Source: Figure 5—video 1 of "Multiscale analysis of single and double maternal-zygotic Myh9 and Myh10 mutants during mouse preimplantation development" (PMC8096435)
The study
The authors remove non-muscle myosin II heavy chains, motor proteins that generate actomyosin contractility, from mouse embryos and film preimplantation development. Both the maternal supply (deleted in the oocyte with Zp3-Cre) and the embryo's own gene copies are removed, for Myh9, Myh10 or both.

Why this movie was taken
It is the long-term imaging of double mutants (mzMyh9;mzMyh10). The two panels show two different embryos of this same genotype; there is no wild-type embryo in the movie. Embryos were recovered at E1.5, inside their zona pellucida (the coat that encapsulates the embryo), and cultured under the microscope. The images are greyscale and look like transmitted light; no fluorescent marker is mentioned. One image every 30 min; the printed clock runs from -23.5 h to 22.5 h, with time zero set by the third wave of cleavage. Scale bar 20 µm.

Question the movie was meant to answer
How do embryos without either myosin heavy chain behave over the period of preimplantation development, in division, shape and internal organisation?

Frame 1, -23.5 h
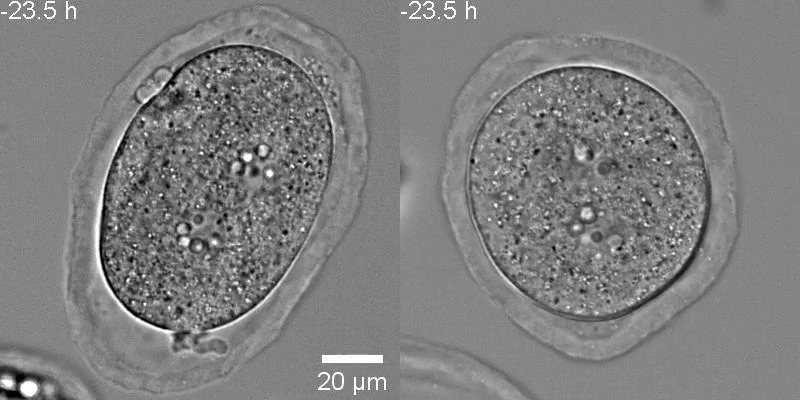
Each embryo here is still one undivided cell, apparently with two nuclei, at an age (E1.5) when a normal mouse embryo has two blastomeres. In each, one smooth membrane encloses granular cytoplasm with no furrow, about 80 µm across in the rounder embryo and over 90 µm long in the oval one. Two clear patches, each with several round bodies that are probably nucleolar precursors, lie about 25–30 µm apart. Most likely these are sister nuclei left by a first mitosis whose cytokinesis failed; a delayed zygote with two pronuclei would look similar, and this frame cannot exclude that.

The zona pellucida surrounds each cell. The small vesicles beneath it in the oval embryo are probably polar bodies or fragments.

Normally, non-muscle myosin II pulls on cortical actin, closing the cytokinetic ring at each cleavage. In wild-type embryos it later drives compaction at the 8-cell stage and helps sort cells inward, before the outer epithelium pumps fluid to form the blastocoel. Losing both MYH9 and MYH10, maternal and zygotic, should cripple these contractile steps. The movie tests what continues without them: nuclear cycles, shape changes, perhaps fluid accumulation, all on a clock that need not depend on cell number.

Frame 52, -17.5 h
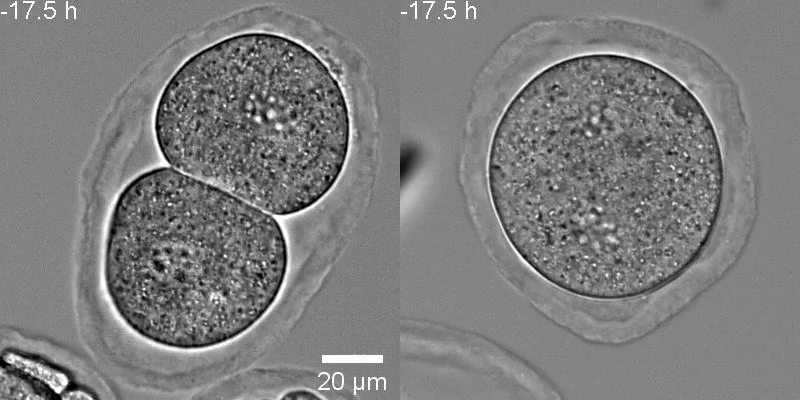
Both embryos go through mitosis, but only one manages cytokinesis. The oval embryo's paired nuclei disappear by -20.5 h as the envelopes break down. At -20.0 h a single clear spindle zone with what look like aligned chromosomes occupies the centre. A furrow notches both sides at -19.0 h, the halves are deeply pinched at -18.5 h, and by -18.0 h a continuous boundary separates two blastomeres, each apparently with one nucleus.

The rounder embryo lags by about half an hour. Its nuclei, now with fewer, larger nucleolar bodies, are still present at -20.5 h and replaced at -20.0 h by one fibrous spindle zone. At -18.5 h a shallow furrow notches both flanks while nuclei reform on either side. It has almost flattened by -18.0 h and is gone by -17.5 h, leaving one smooth, binucleate cell.

The spindle therefore still positions a furrow, and the defect lies in deepening or holding it. Residual contractility, perhaps from MYH14, may sometimes suffice, and the oval cell's narrower equator may have helped.

Two nuclei entering one mitosis and yielding two fits sister nuclei sharing one spindle after a failed cleavage. A late zygote with two pronuclei would look the same.

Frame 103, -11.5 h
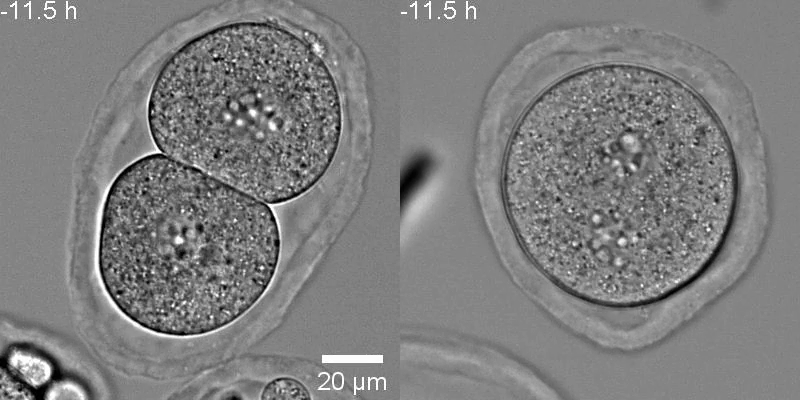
Both embryos are in interphase, growing nuclei rather than dividing. In the binucleate embryo, the two nuclei move inward, their separation falling from about 38 to 30 µm. Their nucleolar bodies become fewer and larger, one especially so in one nucleus by -12.5 h, probably through fusion and growth. In the divided embryo, each nucleus also drifts from off-centre toward the middle of its blastomere. Centring therefore proceeds without these two myosins, probably driven by microtubules.

The blastomeres stay fully separated, with a flat contact steady at about 39 µm, so this cleavage holds. The undivided cell makes no new furrow, consistent with furrowing being a brief, mitosis-linked signal that is not retried in interphase.

Interphase has now lasted some six hours in both embryos with no sign of mitosis, so the two embryos keep similar nuclear timing although one failed to divide. The cell cycle therefore does not appear to wait for cytokinesis.

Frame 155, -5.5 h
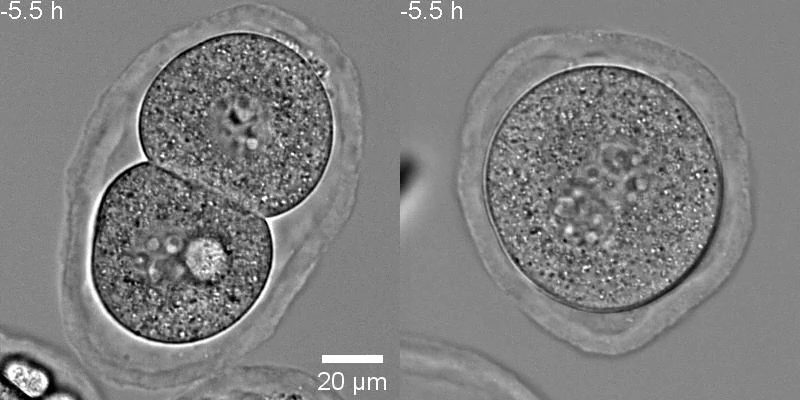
Both embryos stay in interphase, with no envelope breakdown or furrow, while their nuclei mature. In the binucleate cell the nuclei close from about 30 to 20 µm apart and end almost touching near the centre, so the inward movement continues without these myosins, again probably on microtubules. Their nucleolar bodies look larger and more ring-like by -7.5 h, possibly reflecting nucleolar growth, though focus affects this contrast.

One blastomere of the divided embryo forms a round inclusion beside its nucleus. It is faint at -11.5 h, a clear ring about 10 µm wide at -10.5 h, and 13 µm by -8.5 h, after which it barely grows. It lacks nucleolar bodies, so it is probably a fluid vacuole rather than a second nucleus, but its granular look from -7.5 h leaves this uncertain.

The clock's zero marks the third wave and is only 5.5 h away with no other mitosis yet, so the division near -18.5 h was most likely the second wave. That supports an earlier failed first cleavage in both embryos. The count rests on the clock, since so long an interphase would also fit an embryo just past its first cleavage.

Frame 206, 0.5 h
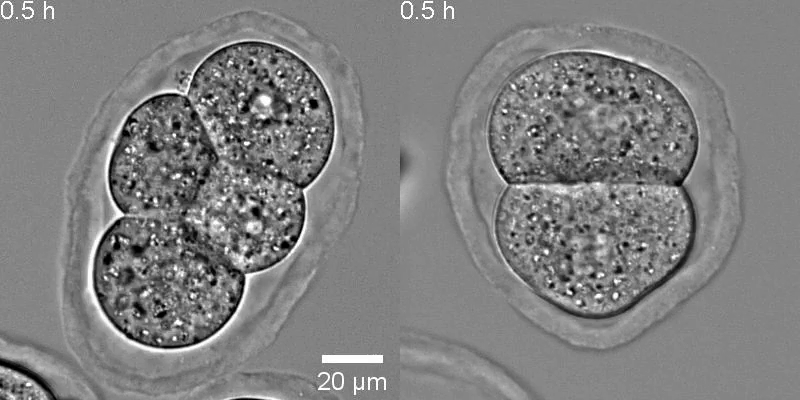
Both embryos go through the third mitotic wave, and this time both complete cytokinesis. In the two-cell embryo, the nuclei are gone by -1.5 h, and half an hour later there are four blastomeres: one daughter pair side by side, the other overlapping in depth. By 0.5 h the sisters have shifted into a staggered cluster with broad contacts, probably through adhesion and confinement by the zona.

The binucleate embryo again lags slightly. Its nuclei vanish between -1.5 and -1.0 h, leaving a single clear central zone that suggests a shared spindle, and by -0.5 h it has cleaved between the former nuclear positions. The two daughters then swing round and spread on each other, their contact widening from about 45 to 58 µm by 0.5 h. Its earlier failure was therefore not permanent; probably residual contractility sometimes suffices. With four and two cells instead of the normal eight, the embryos have apparently missed one and two cleavages, so the blastomeres are probably tetraploid or higher.

The inclusion survives envelope breakdown at -1.5 h, ruling out an ordinary interphase nucleus; its granular texture also makes a vesicle cluster as plausible as the fluid vacuole favoured earlier.

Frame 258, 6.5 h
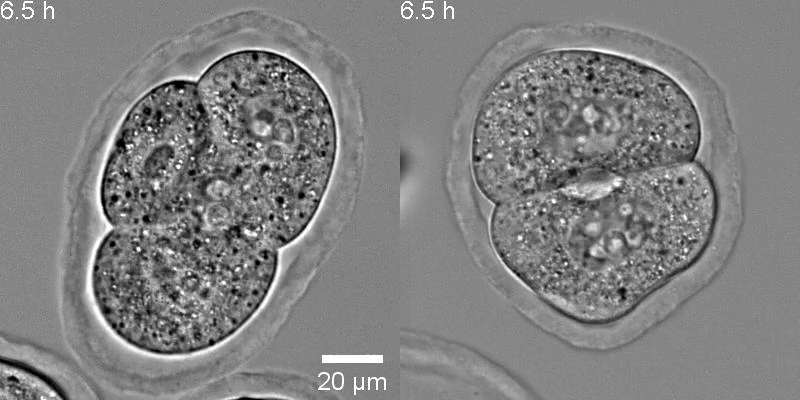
Both embryos re-enter interphase and begin to compact on schedule, despite having four and two cells. In the four-cell embryo, contacts spread and the grooves get shallower. One blastomere's free surface shrinks steadily, from about 35 µm at 0.5 h to about 15 µm at 3.5 h, and is gone from this plane by 4.5 h as the notches on either side meet. Its neighbours have probably spread over it or pushed it out of focus; fusion with one neighbour is less likely but not excluded, since their boundary is no longer clear. In the two-cell embryo, the contact tilts and widens from about 58 to 68 µm. Cadherin adhesion plus remaining contractility could drive this.

Each daughter in the two-cell embryo has one cluster of growing nucleolar bodies, supporting the shared-spindle reading.

At 5.5 h, a clear sliver opens along their contact, and at 6.5 h it is a lens about 20 µm long. This is probably trapped intercellular fluid; whether it is an early lumen or a transient pocket remains open.

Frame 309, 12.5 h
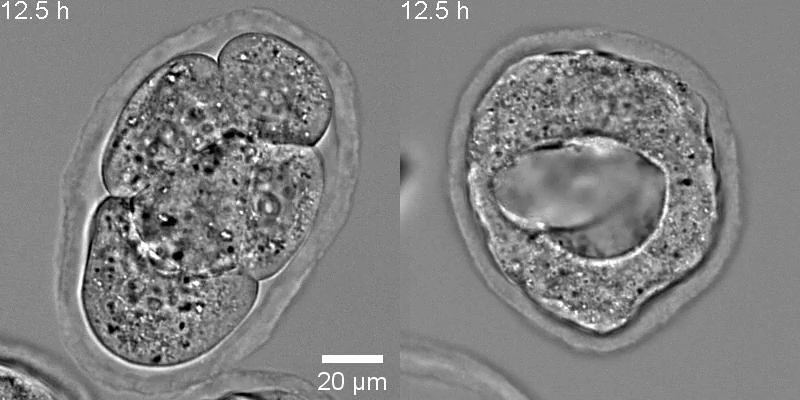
Both embryos enter the fourth mitotic wave, while the two-cell embryo also builds a lumen. The pocket between its blastomeres grows from about 20 to 57 µm long and keeps enlarging after both nuclei disappear by 11.5 h, so it is an expanding cavity rather than a transient gap. A wild-type embryo from the same study shows its first clear lumen only about 23 h after the third wave, so this fluid is early and needs neither eight cells nor these myosins. In normal embryos, Na/K-ATPase and aquaporins draw water behind sealed junctions (PMC3617173), probably the case here too. The wrinkled outer surface from 10.5 h suggests a slack or active cortex.

The four-cell embryo divides asynchronously and incompletely. One blastomere shows a spindle zone at 10.0 h and splits by 10.5 h. The end cell loses its nucleus by 10.0 h, is pinched by deep notches at 11.0 h and broadens again by 11.5 h, through mitotic rounding or a furrow that regressed. The neighbour beside the dividing cell forms a boundary at 11.5 h that is gone from this plane at 12.0 h, possibly another regressed furrow. The central cell keeps its nucleus longest, losing it by 12.5 h, when a rounded outline separates it from its neighbours and favours covering over fusion. A bright sliver along its contact with the end cell may be the first fluid there.

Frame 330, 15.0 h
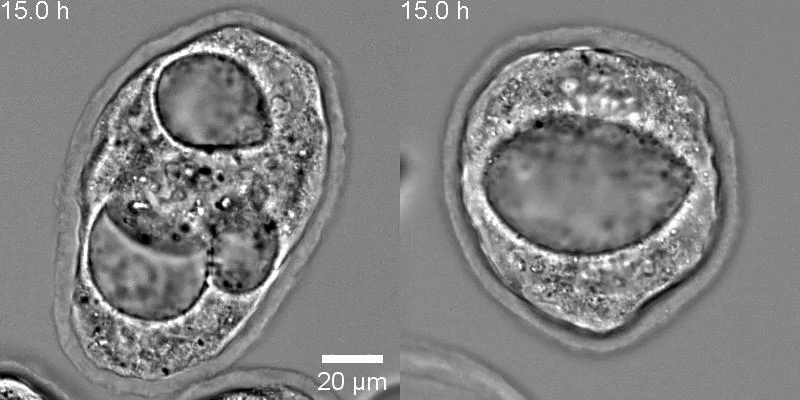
The four-cell-derived embryo now opens lumens of its own, two of them clear by 13.0 h. One lies between the two neighbouring cells at one end of the oval, the other beside the central cell. Both follow cell contacts and have sharp corners, so they are probably intercellular. The first grows from about 15 to 37 µm. The second is already a slit some 33 µm long and mainly deepens, reaching about 40 µm. A round pocket about 8 µm across beside the first is gone by 13.5 h, probably merged into it. A third lumen joins at 13.5 h and is about 20 µm across by 15.0 h. The outer grooves flatten mostly by 13.5 h, probably through compaction and fluid pressure. A faint boundary at 14.0 h may mean the central cell divided. In normal embryos, microlumens at cell contacts coalesce over 2–3 h (PMC6912163); here three remain distinct in this plane.

The two-cell embryo widens its lumen to about 70 µm, slowing after 14.0 h, and its cells now appear thinned to rims at either end. Clusters of round bodies return from about 13.0 h, suggesting nuclei reforming. No new partition appears, so the fourth cytokinesis apparently failed.

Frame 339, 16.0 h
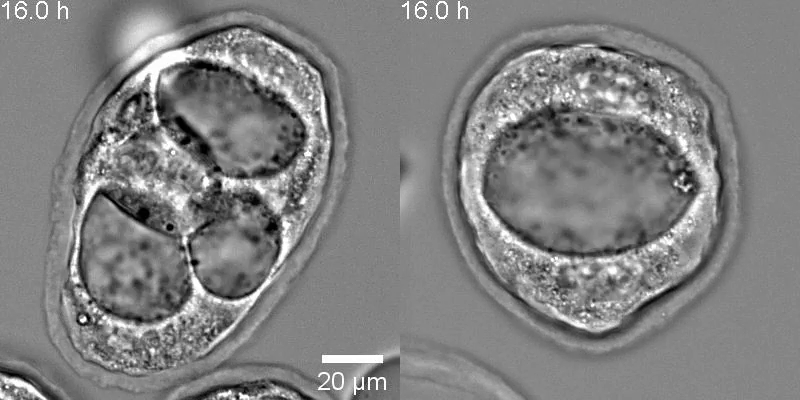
The four-cell-derived embryo keeps pumping fluid into separate lumens rather than merging them. The lumen between the two neighbouring cells lengthens from about 37 to over 50 µm, much of it by 15.5 h. The third widens from about 21 to 30 µm, while the one beside the central cell stays near 38 µm wide in this plane. A faint round ring crowded with dark bodies shows within that last outline, probably the nucleus of a thin cell lying over or under the fluid. The cytoplasm between them narrows, and a thin but intact partition still separates the two lower-end lumens, so closeness alone does not make them coalesce. In other work, pressure differences drain smaller lumens into larger ones through the intercellular space (PMC8445475). Weak contractility could leave that step slow here, though an hour is short and connections may exist in other planes. Sharper boundaries around the central cell and a smaller neighbour by 16.0 h make separate cells easier to recognise, but not to count.

The two-cell embryo's lumen is about 71 µm long and hardly grows, so filling has slowed, though one hour cannot show whether inflow is balanced. Nucleolar-like bodies persist in both cells, clearest in one, supporting a return to interphase without new partitions.

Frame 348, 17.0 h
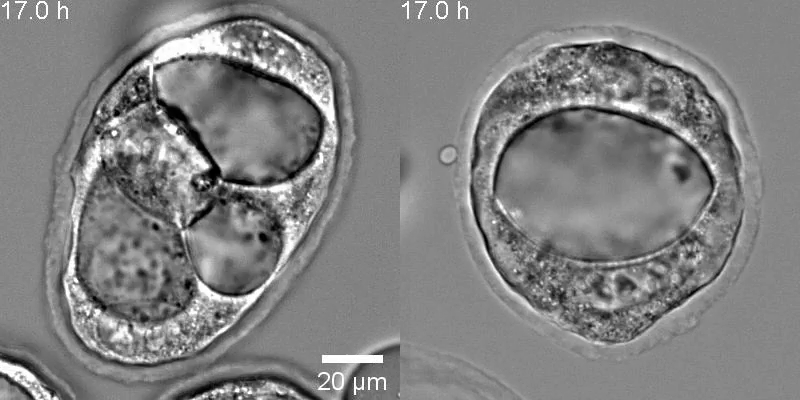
The four-cell-derived embryo keeps inflating its lumens, one of them fastest, so its cavities are becoming more unequal. The lumen between the two neighbouring cells lengthens from about 52 to 59 µm, the third stays near 30 µm, and the one beside the central cell widens slightly, from about 37 to 40 µm, while reaching farther along that cell. Neither of the smaller two visibly shrinks, so fluid is probably still entering from outside rather than passing between lumens; the thin partition between those two also remains. The central cell, wedged among all three, now presents a nearly straight face to the growing lumen, probably flattened by its pressure. A distinct boundary separates it from the small neighbour, supporting separate cells.

The two-cell embryo retains a single lumen about 75 µm long with pointed ends where the two cells meet. Its apparent enlargement appears all at once with a focus shift, so further swelling is uncertain. Ring-like nucleolar bodies become clearer in both cells, especially one where they spread widely, suggesting large or multiple interphase nuclei after the failed cytokinesis.

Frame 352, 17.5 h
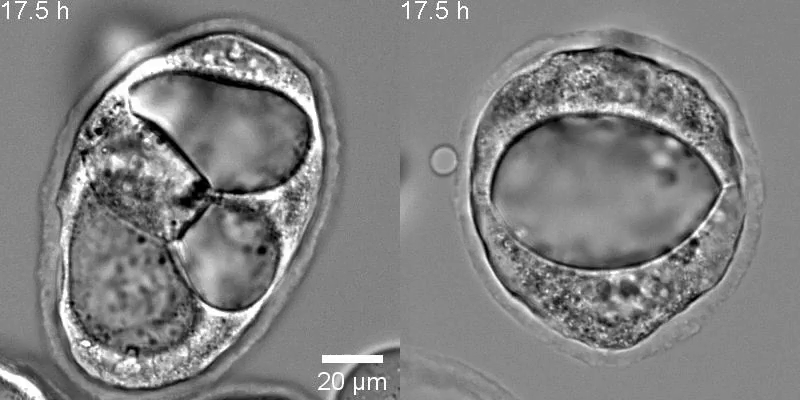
The four-cell-derived embryo keeps filling all three lumens. The largest lengthens only slightly, from about 59 to 61 µm, and its corner pushes a few micrometres farther between the central cell's small neighbour and the outer rim. The third widens from about 30 to 33 µm, and the one beside the central cell also looks larger, about 43 µm against 40, though a slight tilt of the embryo may contribute. None empties into another, and the partition between the two lower lumens and the narrow bridge beside the central cell both hold. The central cell's face on the largest lumen straightens further, consistent with pressure from it.

The two-cell embryo's lumen reaches about 78 µm long with little change in width. At one pointed end a short contact, about 5 µm long, now shows where the cells meet. Such a rim probably carries the seal that retains the fluid. The nucleolar-like bodies look less sharp, probably because focus changed.

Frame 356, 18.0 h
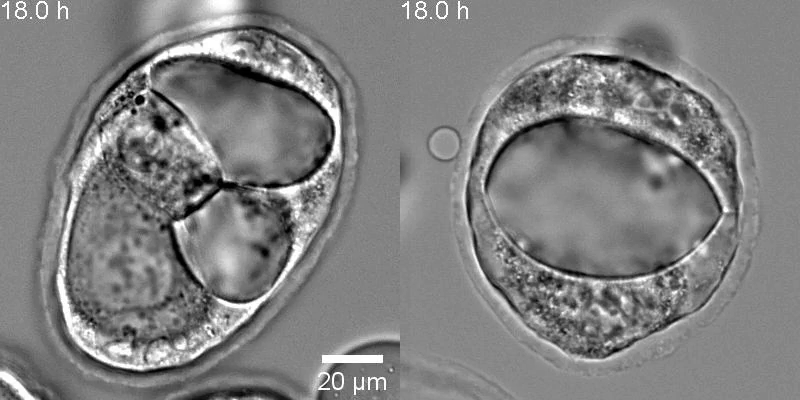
Both embryos stay in interphase while their fluid is retained, and in the two-cell embryo the cavity is still growing. Its lumen lengthens from about 78 to 80 µm and its section area rises by about 4% in sharp focus, so inflow probably still exceeds leakage, though one step is small. The pointed contact persists, consistent with a working seal. Ring-like bodies are sharp again in both cells, supporting the view that their earlier fading was focus rather than nuclear breakdown.

In the four-cell-derived embryo, the central cell presents a round outline about 15 µm wide containing ring-like bodies. This is probably its nucleus with nucleoli, supporting nuclear reformation after the fourth wave. The third lumen looks wider, about 37 µm against 33, and the largest stays near 62 µm, but the embryo has turned and tilted, so neither figure proves inflow. The partitions still hold and no lumen collapses. The nucleus-like ring persists within the compartment beside the central cell, now with a blurred border around it, as expected if a thin nucleated cell covers the fluid there, so its size cannot be judged well.

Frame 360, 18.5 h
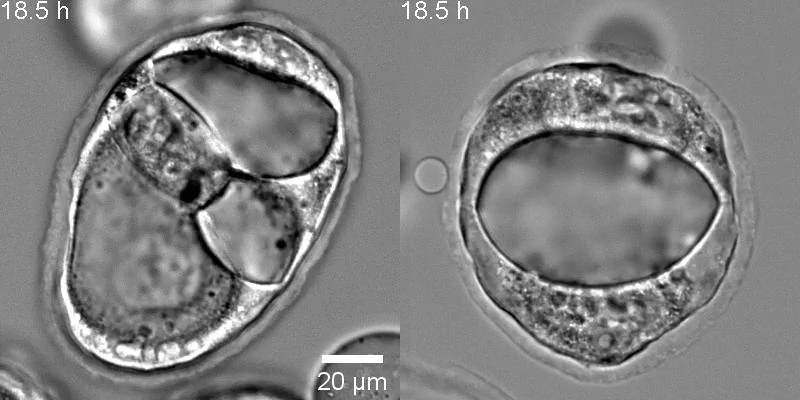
The four-cell-derived embryo may now be redistributing its space between cavities rather than simply filling all three. The compartment beside the central cell bulges into the third lumen. It widens from about 37 to 46 µm level with that lumen, while the third narrows from about 38 to 34 µm and the largest stays near 63 µm. Their shared wall shifts 6–8 µm but remains intact, so higher pressure in the bulging compartment could explain this, as could leakage out of the third lumen. One step with some tilt cannot prove either. A large, faint nucleus-like ring persists in the compartment, so a cell still covers the lumen there, or part of it may be a cell.

The central cell is now a narrow band with a sharp border on that side. Its nucleus with ring-like bodies is clearer, which supports a separate interphase cell.

The two-cell embryo turns slightly and its lumen inches up to about 81–82 µm, with about 3% more area. That is a second small gain in a row, so slow filling looks more likely than balance. Both ends are now sharply pointed, as expected where two cells seal fluid between them.

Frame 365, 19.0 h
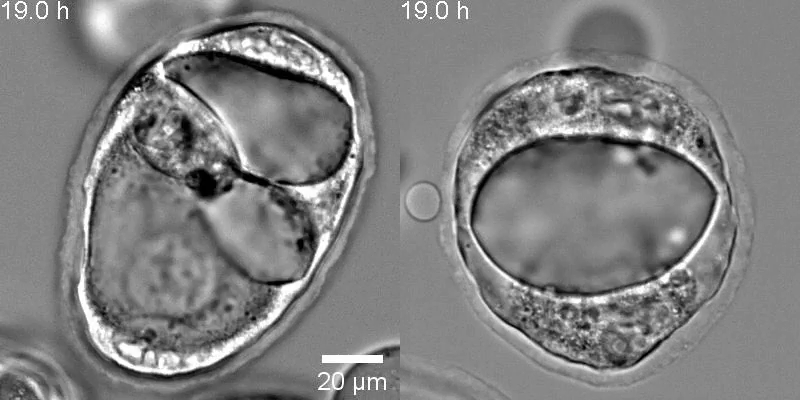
The four-cell-derived embryo may be starting to join two of its lumens. The partition between the third lumen and the compartment beside the central cell, previously anchored to that cell at a sharp corner, now ends in a blurred tip about 5 µm short of it, and the cell's end has rounded up. This could be an opening through which fluid can pass, but the whole wall is blurrier, so it may only have left the focal plane. Neither cavity collapses, so no rapid emptying is visible. The third lumen is again about 37 µm wide, so the last note's redistribution was probably tilt. The largest stays near 63 µm.

The nucleus-like ring within the compartment is now clear, about 27 µm across with several nucleolus-like bodies. It is probably the large nucleus of a thin cell covering the fluid, in line with polyploidy.

The two-cell embryo's lumen keeps filling slowly, reaching about 83 µm with about 4% more area, so its seals hold against continued inflow. Ring-like bodies remain scattered in both cells.

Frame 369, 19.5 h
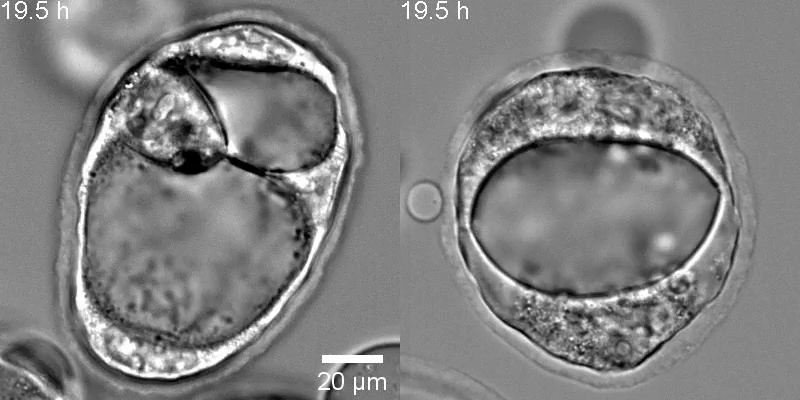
The four-cell-derived embryo now appears to have joined its two lower lumens, so the opening suspected half an hour ago was probably real. The partition below the central cell, fading at 19.0 h, is absent, and one cavity about 75 by 58 µm runs from rim to rim. A membrane giving way under fluid pressure, or cells letting go of each other, would explain so abrupt a merger without strong contractility. The covering cell's nuclear outline has blurred, but its crowded dark bodies are still faintly visible in the same place. That cell has therefore probably stayed, and a small shift in plane accompanies the change.

The central cell rounds out from a band into a wedge and bulges into the upper lumen, which shortens from about 63 to 55 µm. Release from the lost partition or pressure from the merged cavity could push it there; tilt or leakage could also shorten the lumen. The thin bridge beside this cell still holds, leaving two cavities.

The two-cell embryo's sealed lumen lengthens again, to about 84 µm.

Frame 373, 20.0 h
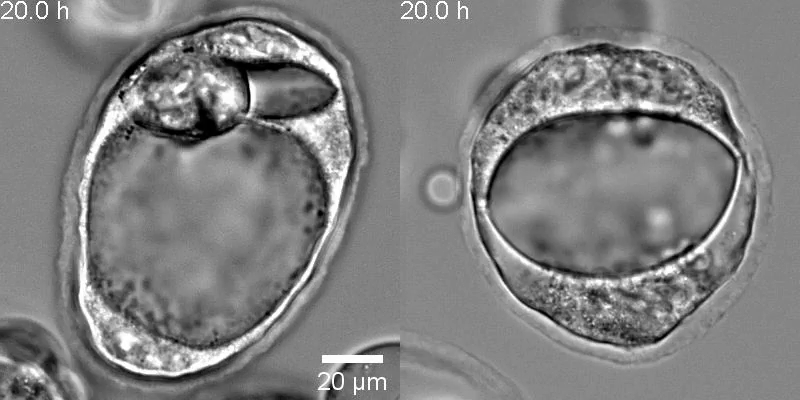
The four-cell-derived embryo is now collapsing its upper lumen while the merged cavity grows, the clearest sign yet that fluid is moving into one dominant lumen. The upper lumen shrinks from about 56 by 34 µm to 29 by 18 µm, with a pointed far end where its cells close together. The lower cavity extends upward by about 10 µm, while the embryo's outline hardly changes. Redistribution within the embryo therefore fits better than leakage outside, and it makes the previous shortening more likely real. Larger cavities tend to have lower pressure, so fluid could pass between cells without these two myosins. No opening is visible through the thin bridge, and some tilt may exaggerate the loss.

The central cell moves into the vacated space and rounds up with its small neighbour, a dark cleft suggesting two cells. Their place beside the main cavity resembles that of an inner cell mass, but says nothing about fate.

The two-cell embryo shifts position and its lumen reaches about 85 µm long and 57 µm across. Area has risen by some 15% in two hours, too steadily for focus alone.

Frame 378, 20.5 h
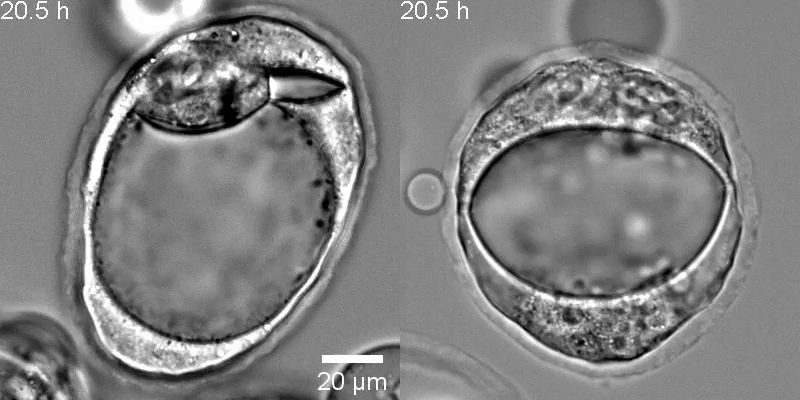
The four-cell-derived embryo keeps draining its upper lumen into what is becoming a single dominant cavity. The upper lumen shrinks from about 29 by 18 µm to 25 by 11 µm, a smaller absolute loss than in the previous half hour, while the main cavity stays near 79 µm wide with little clear growth. So small a volume could pass into it almost unnoticed, though leakage outside is not excluded. The upper lumen's pointed end stays closed, and a sharp junction still separates it from the main cavity, so any transfer is probably through a narrow gap or across cells.

The central cell and its small neighbour spread into the vacated space, and their lobed underside becomes one smooth arc, about 45 µm long, facing the main cavity. Adhesion between cells could flatten it without much contractility. The dark cleft between them persists, still favouring two cells.

The two-cell embryo's lumen swells to about 87 by 59 µm, now gaining more in width than in length. Ring-like bodies sharpen in both cells, forming two groups in one, consistent with multiple or lobed interphase nuclei.

